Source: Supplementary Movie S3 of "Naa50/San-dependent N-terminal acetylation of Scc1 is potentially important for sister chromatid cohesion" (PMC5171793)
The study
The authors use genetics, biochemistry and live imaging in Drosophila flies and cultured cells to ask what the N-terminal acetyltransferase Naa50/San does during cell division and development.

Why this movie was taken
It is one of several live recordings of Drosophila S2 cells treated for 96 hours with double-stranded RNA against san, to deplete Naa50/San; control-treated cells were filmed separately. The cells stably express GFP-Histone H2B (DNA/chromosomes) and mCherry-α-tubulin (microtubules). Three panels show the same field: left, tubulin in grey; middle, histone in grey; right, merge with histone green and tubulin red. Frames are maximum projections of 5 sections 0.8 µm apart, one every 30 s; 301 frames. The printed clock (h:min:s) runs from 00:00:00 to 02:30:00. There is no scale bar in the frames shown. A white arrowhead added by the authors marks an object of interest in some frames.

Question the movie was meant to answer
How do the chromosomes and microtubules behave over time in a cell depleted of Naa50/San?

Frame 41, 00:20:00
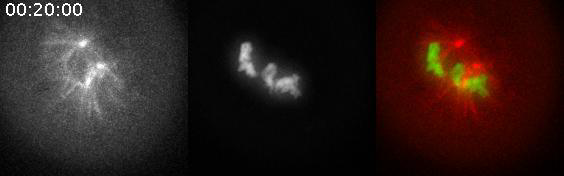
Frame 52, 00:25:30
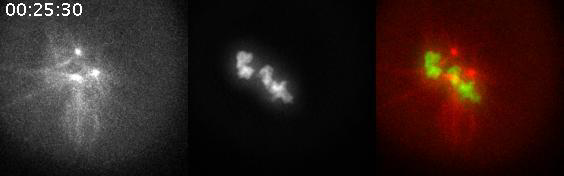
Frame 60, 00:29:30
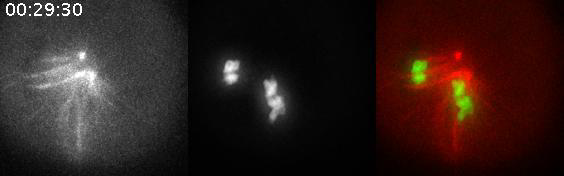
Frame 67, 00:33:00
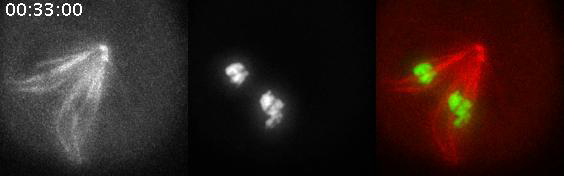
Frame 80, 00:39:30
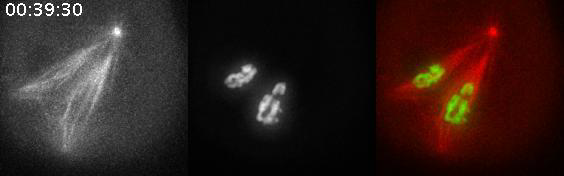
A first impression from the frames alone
Links fail in a burst once opposing pull appears, then the plate resists for about 90 minutes. Seen: through about 20 min of clustered-pole, monopolar organisation, chromosomes rearrange but no piece comes free. Pieces part only after the fibres focus at far ends and the chromatin stretches (36:30-39:30), mostly at 40:00-48:00. The plate formed by 59:00 then stays whole between opposed fibres to 02:30:00, although pieces outside it still split late. Established: cohesin resists spindle pull, and long metaphase tension can cause cohesion fatigue. Inference: the weakness may show only under load, and chromosomes may fall into a weak class that fails at first tension and a resistant class. Simple uniform fatigue predicts continued erosion of the plate, which is not seen. The plate might instead hold already separated chromatids that are merotelically trapped.

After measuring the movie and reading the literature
Some scattered chromosomes left as probable joined pairs
In one fly cell lacking the enzyme San, chromosomes scatter soon after the spindle becomes two-ended, but 2 of the 5 to 7 scattered pieces look like whole chromosomes that were still joined, and one of these split into equal halves only about 108 minutes later, so the scatter cannot simply be read as a burst of broken links.

The tests that would decide this (centromere marking from nuclear breakdown, removal of tension, chromosome identity) could not be run on these files. What follows is one cell.

The cell enters mitosis with its chromatin in two clumps. Between 20 and 40 minutes the clumps rearrange without shedding a countable piece, while fibres extend from clustered poles and the spindle lengthens from about 90 to 136 pixels. From 40:30 pieces come free, reaching seven bodies by 47:30-48:30. The first reader's timing is right: scatter follows opposed fibres by 8-10 minutes. Load and elapsed time cannot be separated.

What the pieces are changes the meaning. The first to leave is two parallel rods travelling together. Its histone signal stays at 17-23 thousand units until, at 148.5-149 minutes, it splits along opposed fibres into 10,099 and 9,928, as a chromosome dividing into sisters should. The track has weak points: it touches the image edge in parts of frames 150-192 and passes close to a second piece at 182-190. That second piece, 12.5-15 thousand, appeared as two near-equal bodies at 59:30, as one again at 62:30, and joined the plate at 112-115 minutes; overlap of two free chromatids is possible. So 2 of 5-7 bodies were probably intact chromosomes leaving a clump. The other 3-5 are undetermined and may include single chromatids.

The plate does persist: about 102 thousand at 53:30 and 98:30, then 118-124 thousand after gaining a chromosome. It is therefore not a closed class, its saturated pixels hide internal separation, and the upper pole leaves the field after about 62 minutes, so its load is unknown. In Movie S4 the central group is lost.

Tiny dots, one marked by the authors as a single chromatid, lie on opposite sides of the plate by about an hour. I infer chromosome 4. In fly embryos near the cohesin threshold, large chromosomes mostly remain cohered but misalign, and chromosome 4 occasionally detaches first. That would account for much of this movie; cause was not tested here. Tension dependence of cohesion loss is also established in human cells.

The authors use Movie S3 to argue that single chromatids appear immediately after arrest; I found no chart of release against bipolarity. Four other depleted movies show scatter but start after onset, and one control does not scatter. Supplementary figure images were not viewed. The sequence is real in this cell; the burst-of-failing-links reading is not supported, and ordinary partial cohesion loss is the likelier account.

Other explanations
(1) First reader: cohesion fails at first tension in a weak class; a resistant class holds. For: scatter 8-10 min after bipolarity; some lower pieces may be single chromatids. Against: 2 of 5-7 bodies seem joined for 60-108 min; S4 loses its plate; tension not separable from elapsed time. About 0.17.
(2) Ordinary fatigue with random timing. For: isolated large split at 148.5 min. Against: dots apart by about 58 min, and the authors make this argument for S3. As sole cause about 0.1; it may cause the late split.
(3) Sisters already separate at nuclear breakdown, only clumped, with single chromatids trapped in the plate. For: resolved parallel rods; piece 2's two bodies at frame 120; plate interior unresolved. Against: rods travel together and part only at 148.5 min. About 0.1.
(4) Artefact of projection, focus or display. For: saturation, 5 slices, edge clipping. Against: split followed over 4 frames with stable masses. About 0.03.

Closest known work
Nearest: PMC6168270 (opened), graded cohesin removal in fly embryos; most chromosomes stay cohered at about 22% cohesin but misalign with unstable attachments; chromosome 4 occasionally detaches first. Same: large chromosomes hold while a small one goes early. Differs: acute TEV cleavage, embryos, 20 min. PMC3149067 (opened): uncoordinated chromatid loss promoted by tension in long metaphase; taxol reduces it and time in monastrol without tension does not produce it to the same extent. Same: the tension test proposed here. Differs: human cells, hours. PMC5951908 (opened): CENP-A S7A weakens cohesion only under tension; different mutant, human cells. PMC4600715 and PMC9858517 seen in search only. Left as new: only the timing in one San-depleted cell.

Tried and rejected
Counting free bodies as cohesion failures: rejected, since bodies include probable joined pairs and one gap closed again (frames 120-126). Plate constancy as proof of resistance: weakened by saturation and unmeasured tension. Other movies for onset: all 4 opened depleted ones start too late. One or two chromatids by intensity for the lower pieces: masses change with focus. Spindle length as a tension readout after 62 min: clipped at the frame edge. Movie S10, also cited for early onset, not opened because the five-movie limit was used.

